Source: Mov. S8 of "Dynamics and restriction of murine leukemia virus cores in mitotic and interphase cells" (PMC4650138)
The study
The authors infect cultured cells, in interphase or arrested in mitosis, with murine leukemia virus (MLV) whose cores carry GFP, and follow the particles by live fluorescence imaging.

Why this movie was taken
It examines virus in a cell arrested in mitosis before infection, which has no radial microtubule network. The cells are U/R (human U2OS osteosarcoma cells expressing the MLV receptor) that also express EMTB-mCherry, a microtubule-binding marker (red). They were treated with the microtubule poison 2ME2, infected, and filmed 45 min after infection. GFP-labelled viral cores are green. Chromosomes are not stained; condensed chromosomes appear as dark regions inside the cell. Single panel, 30 frames at 1.2 frames per second (about 0.8 s apart), clock 0:00 to 0:23. Scale bar 10 µm.

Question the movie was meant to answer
Where are the viral particles in a mitosis-arrested cell without radial microtubules, and how do they move, if at all, over these seconds?

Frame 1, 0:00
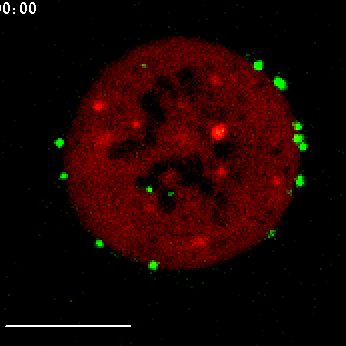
This human U2OS cell is held in mitosis by 2ME2, so MLV cores that enter it meet a cytoplasm with no radial microtubule tracks and chromosomes with no nuclear envelope around them. MLV normally binds its receptor, fuses and releases a core carrying the reverse-transcribing genome. From other work in these cells, cores do not cross an intact nuclear envelope and dock to chromosomes once it breaks down in mitosis, tethered by viral p12 [PMC3531515]. Microtubule motors can carry viral cores long distances in interphase cells, while a particle this large diffuses poorly in crowded cytoplasm. The movie asks what motion remains without those tracks.

The arrest is evident: the cell is round, about 19 µm across, and EMTB-mCherry is mostly diffuse, with no spindle or radial array. 2ME2 has been described as impairing microtubule dynamics without gross depolymerisation [PMC3531515], so some short microtubules may persist, and the few bright foci may be residual microtubule or tubulin assemblies. Condensed chromosomes exclude the marker as scattered, irregular dark masses not aligned on a plate, and marker-filled cytoplasm reaches between them.

At 45 min, most GFP particles still sit at the cell edge; GFP alone cannot tell bound virions from cores that have just fused. Two lie deep inside, at the margins of chromosome masses, and a fainter one lies in outer cytoplasm. Proximity does not yet show tethering.

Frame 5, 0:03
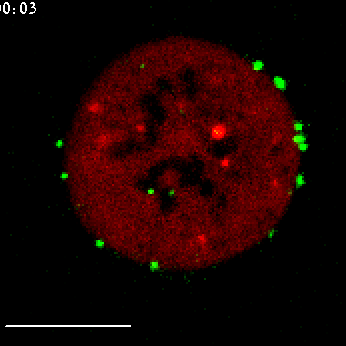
Over three seconds, the cores inside the cell stay confined. The two beside the chromosome masses and the one in outer cytoplasm each shift only about 0.2 µm or less, near the localisation limit, with no directed run. That fits a cytoplasm without microtubule tracks. Chromatin tethering could also hold the central pair, but the outer core, away from visible chromosomes, is just as still, so crowding or other attachments may be enough.

The cytoplasm itself is not frozen: several small EMTB foci drift about 0.4–0.8 µm in different directions while the largest stays put, which suggests small tubulin assemblies jostled locally rather than whole-cell movement.

Particles at the cell edge hold their places, probably bound to receptor or membrane. GFP particles in the medium appear and vanish within a frame or two, some shifting by microns, as expected for unbound virus diffusing through the focal plane. None is seen attaching or entering.

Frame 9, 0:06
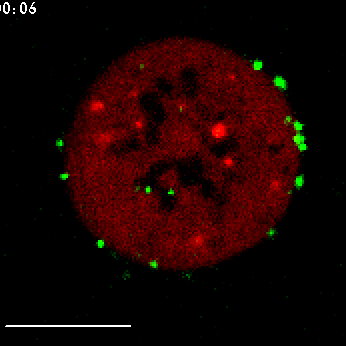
The cores inside the cell still move only locally, with no motor-like run. The left core of the pair beside the chromosomes creeps about 0.25 µm over about three seconds, while its neighbour and the outer cytoplasmic core shift 0.1 µm or less. Known microtubule motors carry cargo at roughly 1 µm per second, so this creep is better explained by thermal jostling or slight movement of whatever holds the core. The chromosome masses keep their arrangement, but this still cannot distinguish tethering from crowding.

Two very faint GFP signals add to the earlier count. One lies in the cytoplasm between the chromosome masses, near an EMTB focus; it was already visible at 0:03 and has moved about 0.2 µm. The other flickers about 0.8 µm from the left core along the same chromosome margin; it has been faintly there since 0:00 and now brightens. A third signal is new, just inside the cell margin beside the cluster of three surface particles. It probably drifted into the focal plane, since it was not seen crossing the membrane and the cluster itself loses none of its members.

EMTB foci again wander about 0.3–0.4 µm, so small cytoplasmic structures remain mobile.

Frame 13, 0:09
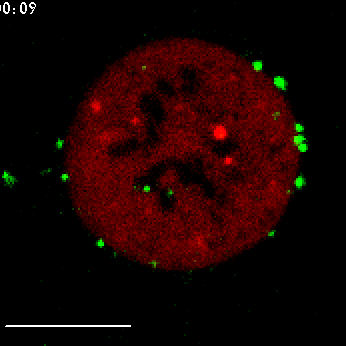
One GFP particle now breaks the pattern of near-stillness. The faint one just inside the cell margin, beside the cluster of three surface particles, first wanders back and forth about half a micron inside the edge, then appears about 0.9 µm away within roughly 0.8 s, in a step that takes it to about 1.1 µm deep. If it is the same particle, that step is fast enough for a motor, but a single jump after reversals is not a sustained run. Free diffusion or carriage in a small endosome is also possible, as is a second particle coming into focus.

The deep cores remain confined. The left core and its faint companion shift by 0.1–0.2 µm and stay 0.7–0.9 µm apart at the chromosome margin, as if held by the same local structure, though shared cytoplasmic drift would look similar. The right core brightened briefly around 0:06–0:07 and is now back to its earlier level without changing place. It probably bobbed through the focal plane, since its neighbour keeps its brightness. The core in the outer cytoplasm also moves only about 0.2 µm, so lying away from chromatin still does not free it.

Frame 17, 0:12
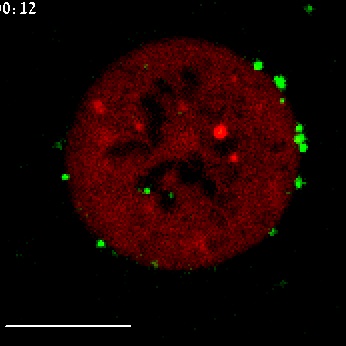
The one mobile particle near the cell margin hops rather than travels inward. If the faint spot is the same particle throughout, it wanders 0.3–0.4 µm, fades, reappears about 1.2 µm along the cortex within 0.8 s, then shifts slightly again. It ends only about 0.3 µm inside the edge, almost 1 µm closer to the surface than at 0:09, which more than undoes its earlier inward step. That weakens the motor explanation. Intermittent diffusion, perhaps in a small endosome or just under the membrane, fits better, though fading leaves its identity uncertain.

The deep cores stay at the chromosome margins, shifting only 0.2–0.3 µm, and the outer cytoplasmic core moves about 0.15 µm. The faint companion flickers but stays 0.7–0.8 µm from the left core, a variation no larger than the error in placing so dim a spot. A shared holding structure therefore remains possible, but unproven.

Small EMTB foci still wander about 0.5 µm, so the confined cores sit in a fluid cytoplasm. Two surface particles on the same side of the cell dim over several frames without appearing inside, probably leaving the focal plane; those next to them stay bright, and no entry is visible.

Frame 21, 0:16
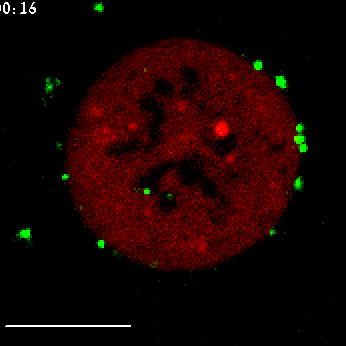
The one mobile particle drops out of view, so its wandering ends without a directed run. It shifts about 0.3 µm along the cell margin by 0:13, then is gone less than a second later and is not seen again by 0:16. It probably left the focal plane; release into the medium is possible, and nothing shows it moving deeper into the cell.

The core left of the chromosome gap is almost fixed, ending within 0.1 µm of where it began. Its neighbour and the flickering outer core shift only about 0.15–0.3 µm. Small EMTB foci drift 0.3–0.5 µm, and even the largest, which earlier stayed put, moves about 0.2 µm, so over these seconds the left core is held more firmly than these structures. Chromatin tethering fits, but so does another local anchor.

Most surface particles hold position. One of those that dimmed stays about 0.7 µm outside the EMTB boundary, farther out than the others, perhaps caught on an unlabelled membrane protrusion, while three bright particles newly seen in the medium are probably free virus passing through focus.

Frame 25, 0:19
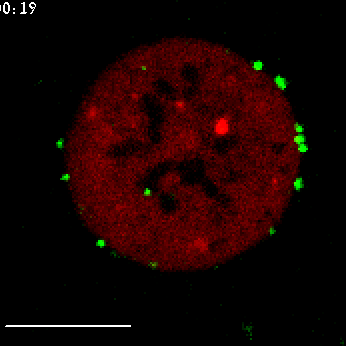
The cores inside the arrested cell remain confined, and no motor-like run appears. The left core ends within 0.1 µm of its position at 0:16 while nearby EMTB foci shift or fade, which supports its being locally anchored, though not specifically to chromatin. Its partner across the gap stays at the chromosome margin, drifting about 0.2–0.3 µm as it dims almost to nothing. It probably slipped out of the focal plane, because the left core stays bright, although core disassembly cannot be excluded. The outer core moves only about 0.2 µm.

The particle about 0.7 µm outside the EMTB boundary brightens but shifts less than 0.3 µm. Meanwhile, the bright particles in the medium move, fade or vanish within one to three seconds. That contrast strengthens the idea that it is attached, perhaps to an unlabelled protrusion, and merely moved into better focus. The other surface particles hold position, and none enters.

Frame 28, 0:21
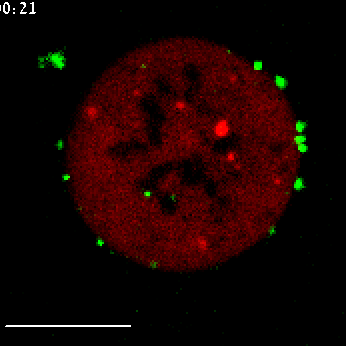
The right-hand deep core comes back into view at the chromosome margin within a second, faint at first and clearer by 0:21, within about 0.2 µm of where it dimmed. Assuming it is the same particle, that favours slipping in and out of focus over core disassembly, and it suggests confinement in depth as well as sideways. The left core and the outer core each shift only about 0.2 µm, in opposite directions, so whole-cell drift does not explain their movement, and neither makes a directed run.

An EMTB focus brightens beside a chromosome mass below the largest focus, after only a weak trace a second earlier. It is probably a small tubulin assembly drifting into focus, because no microtubules grow from it.

Outside, a bright GFP particle, perhaps a virus clump, jumps about 1.3 and then 2.4 µm between frames, reversing direction, as free diffusion or flow would produce. It comes no closer than about 3 µm to the cell. At the cell edge a faint GFP spot now flickers in nearly one place, either virus newly held there or a bound particle brought into focus. Bound particles move 0.25 µm or less, and none enters.

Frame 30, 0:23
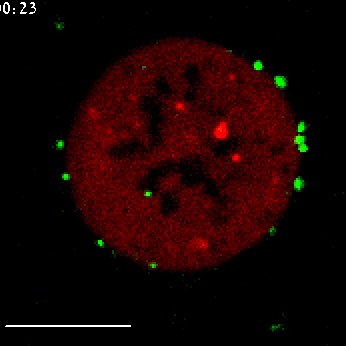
The movie ends with the intracellular cores still confined. The left deep core barely moves, under 0.1 µm, and the outer core shifts about 0.1 µm, while the EMTB focus below the largest one drifts about 0.4 µm. The largest focus now looks elongated, with a small bright spur on the side away from the chromosome mass, perhaps a second assembly meeting it or a short microtubule stub. The right deep core fades again at the chromosome margin, and its repeated dimming and return fit bobbing through the focal plane better than disassembly.

Outside, the bright clump vanishes within a second and faint particles appear elsewhere, as expected for free virus. Surface particles hold position, and none enters.

Across 23 seconds, most particles remain at the cell surface, and the few inside show local motion without a sustained motor-like run. Yet the deep pair lie several microns inside a cell arrested before infection. Slow diffusion over 45 minutes could probably carry them there without radial tracks, though endosomal carriage is possible. Cores docked to labelled chromosomes in 2ME2-arrested cells are nearly motionless in earlier work [PMC3531515], so tethering is a good candidate for the deep pair, but it is undemonstrated here, since the outer core is similarly confined.

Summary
2ME2 holds this human cell in mitosis with scattered chromosomes and no radial microtubule array; EMTB-mCherry is mostly diffuse, with a few foci. About ten MLV particles or small clusters sit at the cell edge from 0:00 to 0:23, and none is seen crossing the membrane. Two cores several microns inside lie at chromosome margins, one with a faint flickering companion, and a fainter core lies in outer cytoplasm. Their frame-to-frame motion is local. Compared end to end, both deep cores have crept about 0.35 µm and the outer core 0.1–0.2 µm. The left core, nearly fixed from 0:12 to 0:19, therefore still creeps over the whole movie.

One particle near the margin hopped to about 1.1 µm deep by 0:09, came back to about 0.3 µm from the edge by 0:12 and was lost after 0:13. The right deep core brightened briefly at 0:06, almost vanished at 0:19, returned within a second and faded again, probably by moving in depth. Without tracks, crowding, attachment and slow diffusion probably govern movement inside the cell, while free virus outside moves microns between frames.

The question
The movie answers this partly. It shows the locations well: most particles are at the surface, with a few inside, including two beside chromosomes (0:00, 0:06, 0:12). Over these seconds the internal cores jiggle or creep by tenths of a micron, with no sustained directed run (compare 0:00, 0:12, 0:19 and 0:23). The hopping particle at 0:09–0:13 is the exception, and its reversals fit intermittent diffusion better than a motor.

The movie cannot show how the deep cores got there, whether they are tethered to chromatin or whether some are in endosomes. It covers one cell in one plane, with no untreated cell. In the study's interphase movie, only about one in ten GFP particles over the cell moves more than 1 µm in a similar time, so seeing no run in three cores is weak evidence that losing microtubules causes the confinement. Earlier work found cores motile in 2ME2-treated cells with intact nuclei and motionless on labelled mitotic chromosomes [PMC3531515], which makes docking a likely reading for the deep pair but does not prove it here.

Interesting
1. Both deep cores and the chromosome edges beside them drift the same general way late in the movie. The right core moves about 0.35 µm and the small mass it touches about 0.25 µm in a similar direction. This could mean tethering or shared local flow. Confidence is low: the chromosome edges are unstained and fuzzy, and although most surface particles stay put, one moves about 0.3 µm the same way. Labelled histone, longer 3D tracking and p12 mutants would test it.

2. An EMTB focus below the largest one appears to travel about 1.6 µm between 0:00 and 0:23, and the largest becomes clearly elongated, with a small spur, from 0:21 to 0:23. Foci may drift, associate or carry short microtubules. Confidence is moderate for movement, low for identity, since the smaller focus nearly disappears at 0:15 and again at 0:19. Faster 3D imaging with pericentrin and tubulin labels would help.

3. One particle stays about 0.7 µm outside the EMTB boundary, farther out than the other edge particles and at nearly the same place from 0:00 to 0:23, although it dims between 0:12 and 0:16 and recovers. It may be bound to a retraction fibre, which rounded mitotic cells commonly keep. Confidence is moderate for attachment, low for the structure. A membrane dye and receptor-negative cells would test this.

